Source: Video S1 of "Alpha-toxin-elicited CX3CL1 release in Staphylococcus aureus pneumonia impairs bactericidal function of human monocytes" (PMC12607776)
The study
The authors examine Staphylococcus aureus lung infection using patient samples, human lung tissue models and blood monocytes, asking about the toxin α-toxin, the chemokine CX3CL1 (fractalkine) and how monocytes behave.

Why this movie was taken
It is a 3D migration assay. Freshly isolated human blood monocytes from healthy volunteers, stained with the membrane dye PKH26 (the cells appear as green dots), were set in a polymerized collagen gel in a µ-slide chamber. The gel lies between two side-chambers holding medium with (+, 100 ng/ml in the methods and movie legend; a figure legend says 10 ng/ml) or without (-) CX3CL1. Three panels are stacked: top +/+, middle -/-, bottom + on the left and - on the right. Lines overlaid by an automated cell-tracking algorithm show the distance and direction travelled by each monocyte; their colours are not explained. The methods give one image every 5 min for 2 h at 37°C; no clock or scale bar is visible in the frames supplied, and the real time per video frame is unsure.

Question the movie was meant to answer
How do monocytes move in the gel, in distance and direction, under each of the three side-chamber conditions?

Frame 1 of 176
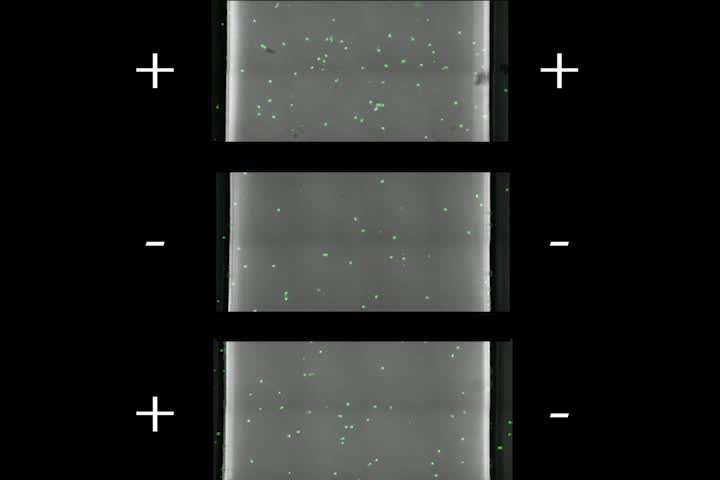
Human blood monocytes sit suspended in a collagen gel, a simplified stand-in for tissue matrix, flanked by medium with or without CX3CL1. In other work, monocytes sense soluble CX3CL1 through CX3CR1, a Gi-coupled receptor carried at highest levels by the CD16-positive subsets. Its signalling can polarise actin toward the side with more ligand, and leukocytes usually cross collagen in an amoeboid way, squeezing between fibres with little need for adhesion.

The three set-ups separate possible responses. With no chemokine, the cells show their baseline wandering. Chemokine on both sides should tell whether CX3CL1 makes them move more without a consistent direction (chemokinesis), although opposing gradients probably exist until diffusion evens them out. Chemokine on one side only asks whether they climb the gradient (chemotaxis).

At this starting point the PKH26-labelled monocytes are scattered across each gel as compact spots, mostly single with a few pairs or small clusters, and show no obvious crowding toward a CX3CL1 side. Fainter, blurred cells probably lie at other depths. No tracks have been drawn, so motility cannot yet be judged. The +/+ gel holds clearly more cells than the -/- gel, so path length and direction per cell will be more informative than the number of tracks.

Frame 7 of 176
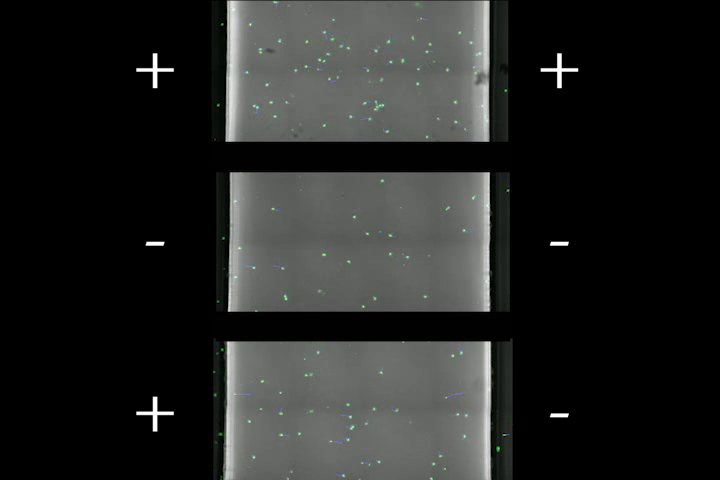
The monocytes are already crawling through collagen in all three gels, including the one without CX3CL1. Tracks now trail cells in the -/- gel, two of them near one side heading inward, so added chemokine is not required for movement. In other work, human blood monocytes move through loose collagen behind rapidly remodelled planar protrusions with only modest help from myosin II, whereas in dense collagen they need Rho-myosin contraction to move freely (PMC4848558). Which applies here depends on the gel; in either case a protrusion settling spontaneously on one side of the cell would explain this baseline movement.

The cells are heterogeneous: many barely shift while a few go several body lengths. Differences in polarisation, recovery from isolation or local pore size could explain this.

In the +/- gel, the two longest tracks belong to monocytes heading toward the CX3CL1 reservoir, one near each gel border. Neighbours in mid-gel move both ways, and the +/+ monocytes also split, so neither chemotaxis nor faster movement can be claimed yet. Apparent pauses between jumps reflect time-lapse sampling, not stop-and-go crawling.

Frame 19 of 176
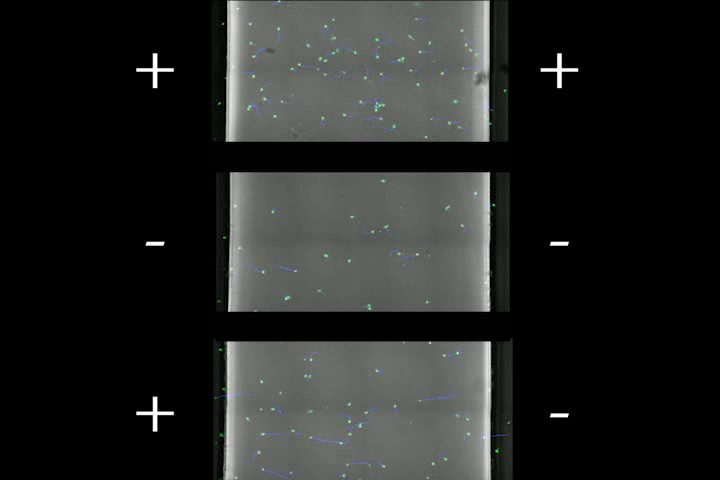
Monocytes in the +/- gel are starting to separate into a persistent group heading mainly toward CX3CL1 and a larger, slower remainder. The two leaders kept their course: one crossed the gel border into the CX3CL1 chamber, while the other pushed deeper into the gel from the chemokine-free side. Several mid-gel cells extended fairly straight tracks the same way, and another moved from the chemokine-free chamber to the gel edge. Nearly stationary neighbours argue against the whole gel drifting.

This fits chemotaxis, probably with CX3CR1 signalling stabilising an actin-rich front facing higher ligand. But a few monocytes go the other way, and the gradient itself is not visible. Movement outside the gel may include fluid flow.

In the +/+ gel, monocytes spread in mixed directions. The few mobile -/- cells also make long tracks, several toward the same side, so some directional persistence needs no added chemokine, and chemokinesis remains unproven.

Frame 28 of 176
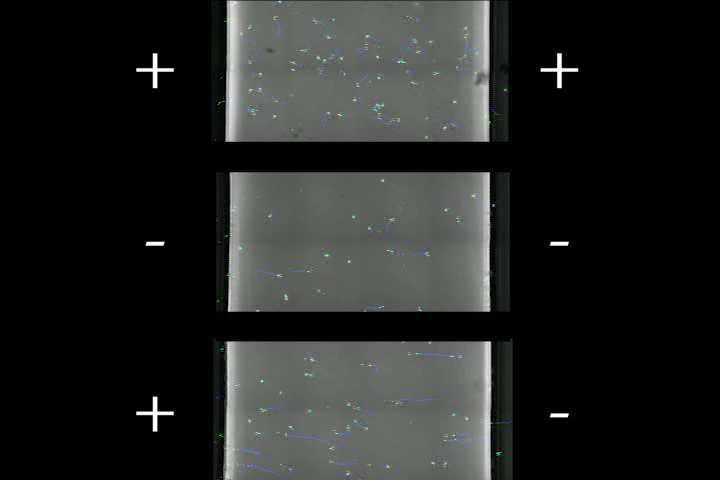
The +/- monocytes heading toward CX3CL1 are keeping their direction, and new ones are joining. Two cells near the CX3CL1 border have moved closer to it, several mid-gel tracks have advanced the same way, and the cell that entered from the chemokine-free edge is now well inside the gel. Another cell turned from a sideways path toward the ligand. Near the chemokine-free side, one member of a pair left early while its neighbour stayed put and is only now setting off behind it. Cells in nearly the same surroundings can therefore polarise at different times, perhaps through CX3CR1 level or local pores. This strengthens the case for chemotaxis, with a receptor-stabilised front a likely mechanism.

The +/+ monocytes still scatter, some moving across the chemokine axis. In the -/- gel, a touching pair separates and the two inward-moving cells persist. The comb-like cell edges are a video-blending effect, not protrusions.

Older track segments disappear as cells advance, so track length reports recent movement, not total distance.

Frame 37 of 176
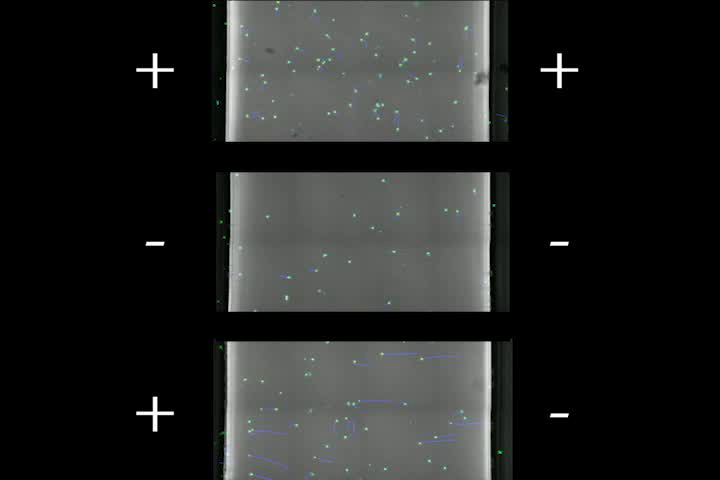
CX3CL1-directed migration in the +/- gel is becoming sustained, while monocytes without added chemokine lose their momentum. The cell that left the pair near the chemokine-free side has become a clear leader, running straight toward the ligand, and its former partner now follows on nearly the same line. Their earlier difference was therefore one of timing, not of lasting responsiveness. The runner that had pushed deep into the gel from the same side, now in mid-gel, made a similarly long advance, and three monocytes near the chemokine-free border, at least one recently arrived from that chamber, are heading inward together. Others are closing on the CX3CL1 border.

The two inward-moving -/- monocytes, by contrast, gained little ground and their recent tracks shortened. This weakens my earlier emphasis on persistence without chemokine: it now looks transient, as expected if spontaneous fronts collapse. Receptor signalling probably keeps renewing the front in the +/- cells, although aligned fibres or a path opened by the leader could also guide followers.

Responses remain uneven: some +/- cells stay put, and a few in mid-gel move across the gradient. The +/+ monocytes mostly make short, scattered tracks, so CX3CL1 on both sides gives no obvious speed gain here.

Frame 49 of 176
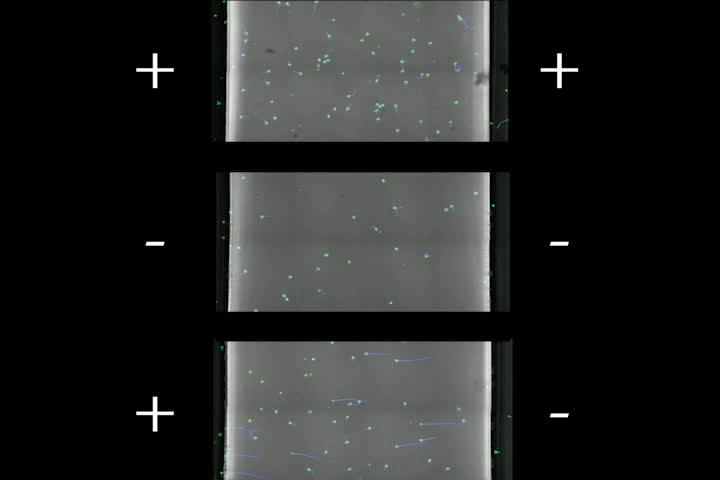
The +/- monocytes are completing their runs: three that were close to the CX3CL1 border have now reached or crossed it, so the ligand evidently still guides cells near its source. If CX3CR1 is the sensor, it has probably not been saturated or desensitised enough there to lose direction. Behind them, the two cells on nearly the same line, the mid-gel runner and the cells from the chemokine-free side all advanced the same way. The follower gained on the leader, so it is crawling faster, perhaps through a channel the leader opened.

Cells that had been moving across the gradient mostly stalled, and other neighbours scarcely moved, which again argues against bulk gel drift.

Without chemokine, the two inward-moving monocytes have stopped, while others began short moves in mixed directions. That supports spontaneous fronts forming and collapsing. The +/+ monocytes make short, often bent paths without a shared heading, as expected if no consistent gradient stabilises their fronts.

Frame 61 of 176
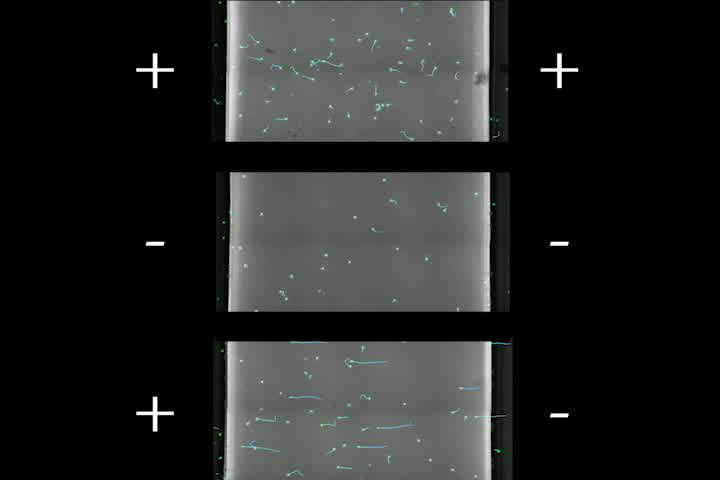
Monocytes on the CX3CL1 gradient keep climbing it, and more are being recruited. In the +/- gel, the mid-gel runner, a cell along the gel edge and several behind them made long, nearly straight runs toward the ligand, while new tracks lead in from the chemokine-free side. Two cells moved off-axis first, then turned toward CX3CL1. Such a turn fits a front being reoriented by an external cue, presumably through CX3CR1, more than fibre guidance alone.

The leader has now stalled, and its follower overtook it on a neighbouring line. This weakens my idea of a channel opened by the leader: each cell probably reads the gradient for itself, and even responders can lose polarity.

After a quiet spell, a minority of +/+ monocytes again make longer, often bent paths in mixed directions, whereas most -/- cells barely move. The typical +/+ step has not grown and is smaller than at the start, when -/- cells also crawled. Chemokinesis is therefore possible but weakly supported, and changed track rendering and unequal cell numbers limit the comparison.

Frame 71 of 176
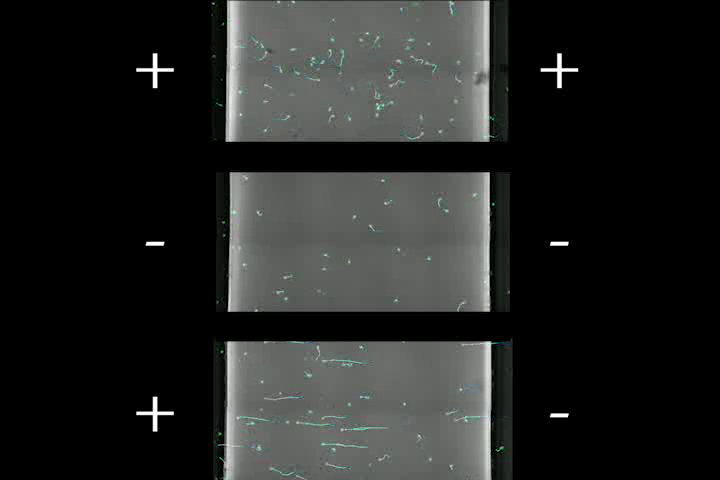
CX3CL1 is still guiding monocytes across the full width of the +/- gel, so a usable gradient probably spans it. Mid-gel runners extend long, nearly straight paths toward the ligand. One cell near the source crosses into the CX3CL1 chamber, and two from the chemokine-free side press further inward. Their paths suggest that receptor signalling, presumably through CX3CR1, keeps renewing the front on the same side of each cell.

Not every cell in the gradient responds: one runner moves on past a neighbour that has been looping locally, another cell crawls across the gradient, and one near the chemokine-free border has stalled. Such contrasts at close range favour differences in the cells' own state, though pore structure could contribute.

The +/+ monocytes remain active but bend and turn, one tracing a wide arc, so they gain little net distance. Cells without chemokine make only short, curved moves. The clearest effect of one-sided CX3CL1 is therefore directional persistence; chemokinesis in +/+ remains plausible.

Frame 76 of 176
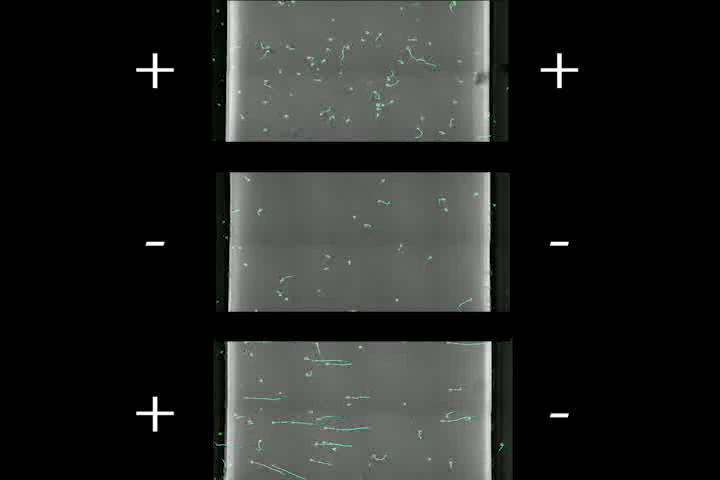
Guidance by CX3CL1 is still spreading to new cells, while the cells already climbing differ in speed. In the +/- gel, a mid-gel monocyte that had barely moved now makes a straight run toward the ligand, and others from the chemokine-free side press on beside it. Of three neighbouring mid-gel runners, one covers the most ground, one follows more slowly and one advances much less, so a shared heading does not fix the pace. Gradient sensing probably sets where the front forms, while contractility and local pore size limit speed.

One monocyte stalls just short of the CX3CL1 border, and another loops locally nearby. Receptor saturation or desensitisation is possible there, but others have crossed, so it is not general.

One +/+ monocyte makes a long, fairly straight run while most neighbours turn or stay local. Persistence is therefore not exclusive to +/-; what distinguishes that gel is the shared heading. The -/- cells still make only short moves.

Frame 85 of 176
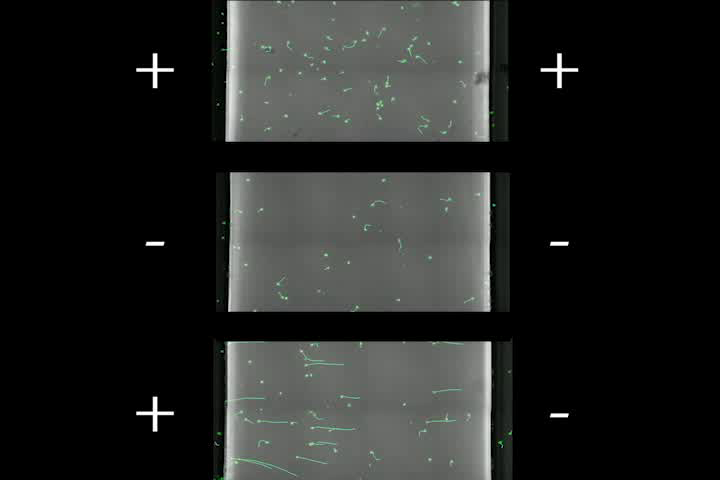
Monocytes are delivering themselves to the CX3CL1 side while others behind them gain pace, so the gradient still appears usable across the +/- gel. Two runners reach the CX3CL1 border, with another on a converging path close behind. On the chemokine-free side, a cell that had made only a short advance now makes a long, straight run, parallel to a neighbour that passes slower cells. This late acceleration fits an established front gaining contractile drive or finding wider pores, though neither is visible.

Direction can still fail midway: one of two adjacent mid-gel runners veers off-axis after a straight approach, while its partner holds course and draws level. A local fibre obstacle or temporary loss of polarity could explain this. Two other mid-gel cells have slowed without turning back.

The long +/+ run has ended and its recent track has faded, so that persistence was transient, without a shared cue to sustain it. Its neighbours, and the few mobile -/- cells, make short, often curved moves.

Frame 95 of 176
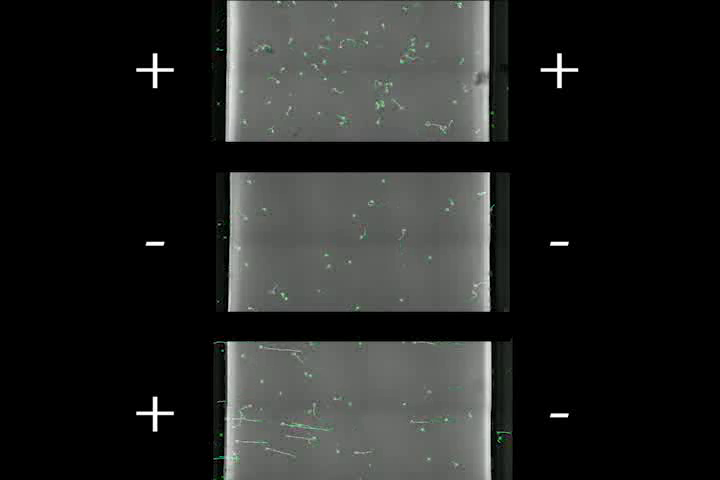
The climbing monocytes can go around an obstruction and recover their heading, so CX3CL1 seems to keep correcting their course. In the +/- gel, the runner that had veered off-axis has turned back and made a long, straight run toward the ligand, while its partner now takes almost the same sidestep at the same place. A faint monocyte that has not moved since the start lies just where the first runner turned, with a stationary pair beside it. The runners may be steering round these cells or the matrix holding them, which fits better than the loss of polarity I also suggested.

Near the source, one of the two lower runners has crossed into the CX3CL1 chamber, while the other hangs back at the gel edge. A cell that had been looping nearby now heads straight for the border, which weakens saturation or desensitisation as the reason for its looping; its front probably just stabilised late. Another mid-gel cell also starts a straight run, although the fast runner near the chemokine-free side has stalled.

The +/+ monocytes turn and wander, with one longer sideways run, and -/- cells move only short distances.

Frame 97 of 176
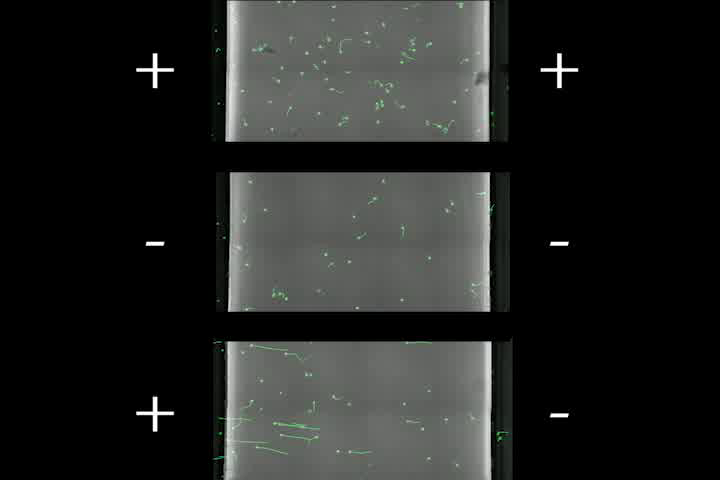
The detoured pair in the +/- gel again points to a local obstacle, either the stationary cells at the turn or the matrix around them: the second monocyte has finished the same sidestep as its partner and resumed its course toward CX3CL1, and the two now advance by similar amounts. A front that re-aims after a forced detour fits continued external guidance, presumably through CX3CR1.

Runners closest to the source keep their pace. One passes from the gel edge into the CX3CL1 chamber, another reaches the border, and a third closes in behind, so they show no obvious slowing near high ligand. Two runners further back advance less, though the interval is too short to link speed to ligand level. One closely spaced pair in mid-gel and other neighbours remain nearly still, so responsiveness is still uneven.

One +/+ monocyte turns sharply across the chemokine axis, and the few mobile -/- cells shift slightly in different directions, so neither gel shows a shared heading.

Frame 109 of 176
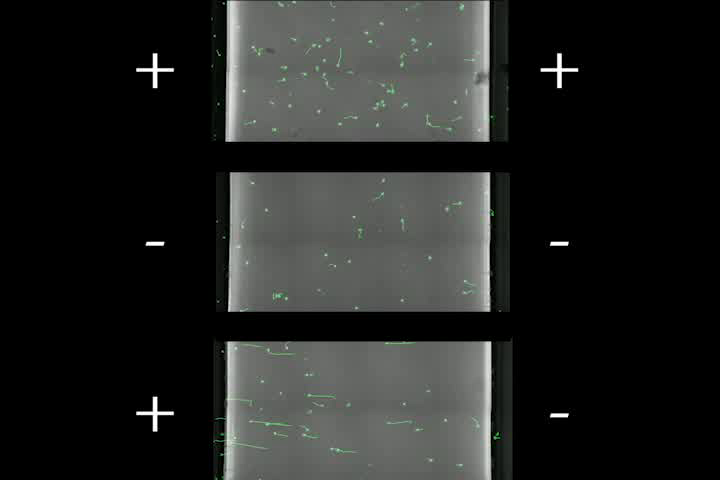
The CX3CL1 gradient is still recruiting monocytes deep in the +/- gel while earlier climbers leave it. A mid-gel cell that had only a short, bent track now makes a straight run toward the ligand. Near the source, one monocyte crosses into the CX3CL1 chamber, and another curves locally before running straight to the border. This fits a front that wanders until receptor signalling, presumably through CX3CR1, stabilises it. Of the detoured pair, the first member is now at the border, while the second has slowed after a straight stretch and turned across the gradient.

Pace still varies at close range: two mid-gel runners on overlapping paths draw apart, a third just beside them gains little ground, and a runner farther back appears to pass an almost stationary neighbour. Differences in contractility or pore size probably limit speed even where the gradient is similar. From the chemokine-free side, two cells keep advancing.

In the +/+ gel, the monocyte that had turned now makes a straight run across the chemokine axis, again showing persistence without a shared heading. The few mobile -/- cells still move only short distances.

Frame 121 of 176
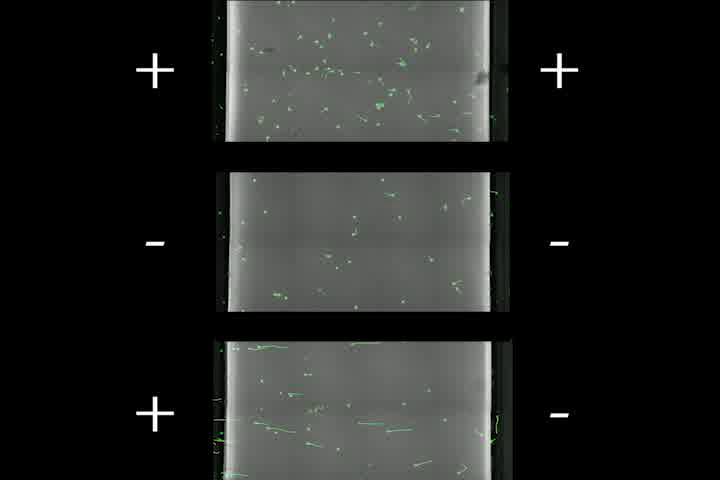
CX3CL1 keeps drawing monocytes through the +/- gel, and cells that had lagged are now among the best climbers. The front one of the two overlapping runners has crossed into the CX3CL1 chamber, as has the cell beside it that had curved before reaching the border. The leading member of the detoured pair, by contrast, has halted at the inner gel edge, while its partner, back on course, gains only a little ground. Arrival at the source thus leads some cells out of the gel and leaves others waiting, perhaps where the gradient flattens or the gel edge resists them.

Farther back, a monocyte that had barely advanced now makes a long, straight run at the same pace as the neighbour ahead of it. Another starts toward the ligand near the chemokine-free side. Closer to the source, a cell that had made only a short, bent path also sets off. Receptor signalling, presumably through CX3CR1, probably stabilises fronts at different times in different cells. One runner clearly leaves its stationary neighbour behind, confirming the passing that seemed likely earlier. A previously fast mid-gel cell slows without reversing, and monocytes near it loop locally.

The straight +/+ run has ended in a turn. Most +/+ and -/- cells make short, mixed moves, so the shared heading still belongs to the one-sided gradient.

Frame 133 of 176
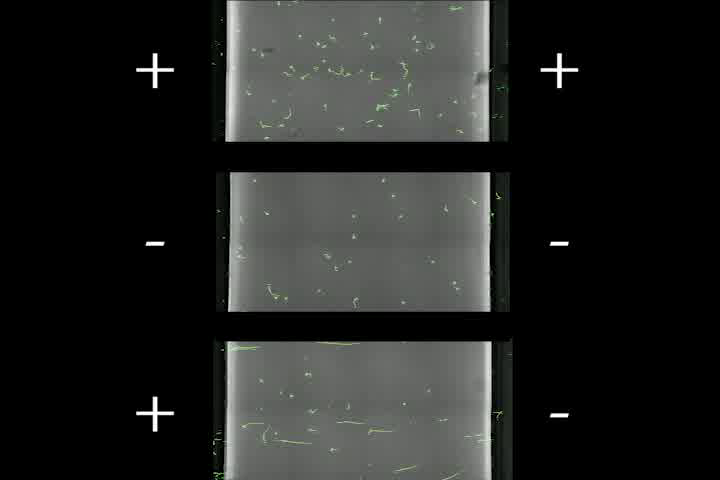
The CX3CL1 gradient still orients monocytes across the +/- gel, but individual fronts remain easily lost. Along the gel edge, one runner reaches the CX3CL1 border and another makes a long, straight advance far behind it. Two mid-gel runners keep their heading at similar pace, and a cell below them that had gained little ground now speeds up toward the ligand. New tracks enter from the chemokine-free border, so recruitment evidently continues late.

Nearer the source, two neighbouring runners part: one continues more slowly while the other turns sharply off the gradient and curves away. A local obstacle or a collapsed front could explain this; a general loss of the cue is unlikely with others climbing around it. Another cell that had just run toward CX3CL1 has stalled.

Many +/+ monocytes make short, curved or angular moves, and the sideways runner bends again. In -/-, one cell leaves a small cluster across the gel axis, showing that spontaneous polarity still arises without a shared heading.

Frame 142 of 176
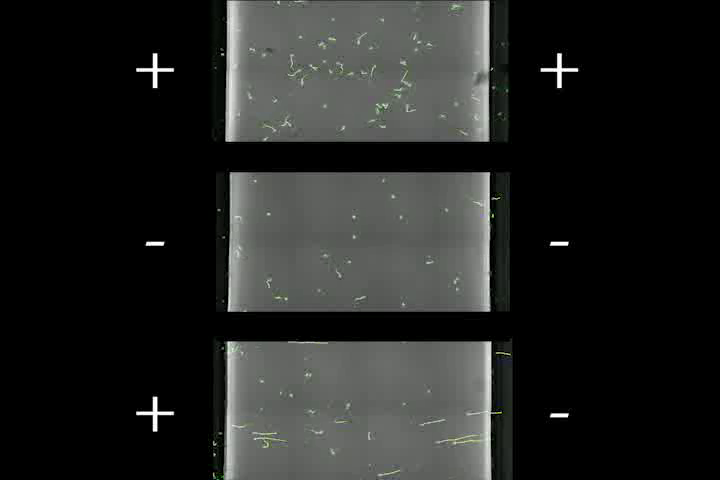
CX3CL1 is now guiding a late wave of monocytes in from the far side of the +/- gel. Two make long, parallel runs from the chemokine-free border, and a third has just crossed from that chamber into the gel. A cell ahead of them turns a short advance into a straight run. Nearly stationary neighbours further in argue against drift, so the gradient probably still reaches this border.

Mid-gel, guidance is failing in some cells: one runner turns across the gradient and stalls, while another slows without reversing. Their fronts may have collapsed or met dense collagen. Nearer the source, the curving cell still loops locally while two neighbours run straight to the ligand side, one apparently newly mobilised. The earlier border arrival now makes only short local moves, as might happen where the gradient flattens.

The +/+ monocytes lengthen their tracks, many across the axis, and the sideways runner doubles back. In -/-, one cell turns and another makes a short run, while the cell that left the cluster stalls.

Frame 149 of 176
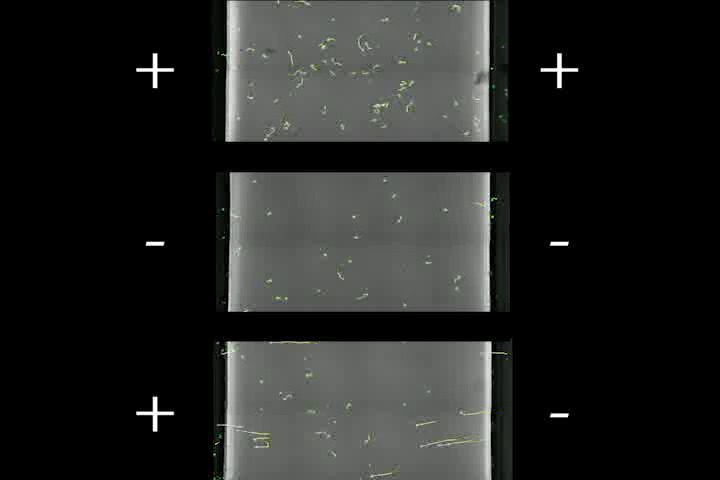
CX3CL1 is now pulling the late wave of monocytes properly into the +/- gel. The two parallel runners near the chemokine-free border keep pace with each other, the cell that was crossing from that chamber is inside, and another is now crossing behind it. Runners along both gel edges also advance. The cell just ahead of the late wave gains little ground, so the newcomers are catching up, and cell-intrinsic contractility or local pore size probably limits it.

Near the source, one monocyte passes into the CX3CL1 chamber and another follows towards the border, while its close neighbour stalls. The cell that had curved away beside them appears to have made a U-turn back towards the ligand, which suits a misdirected front being re-aimed, presumably through CX3CR1, better than lasting loss of sensing. The mid-gel runner that had slowed has now stopped.

One +/+ monocyte bends into a wide arc and others turn locally. In -/-, movement stays short and one cell turns, again without a common heading.

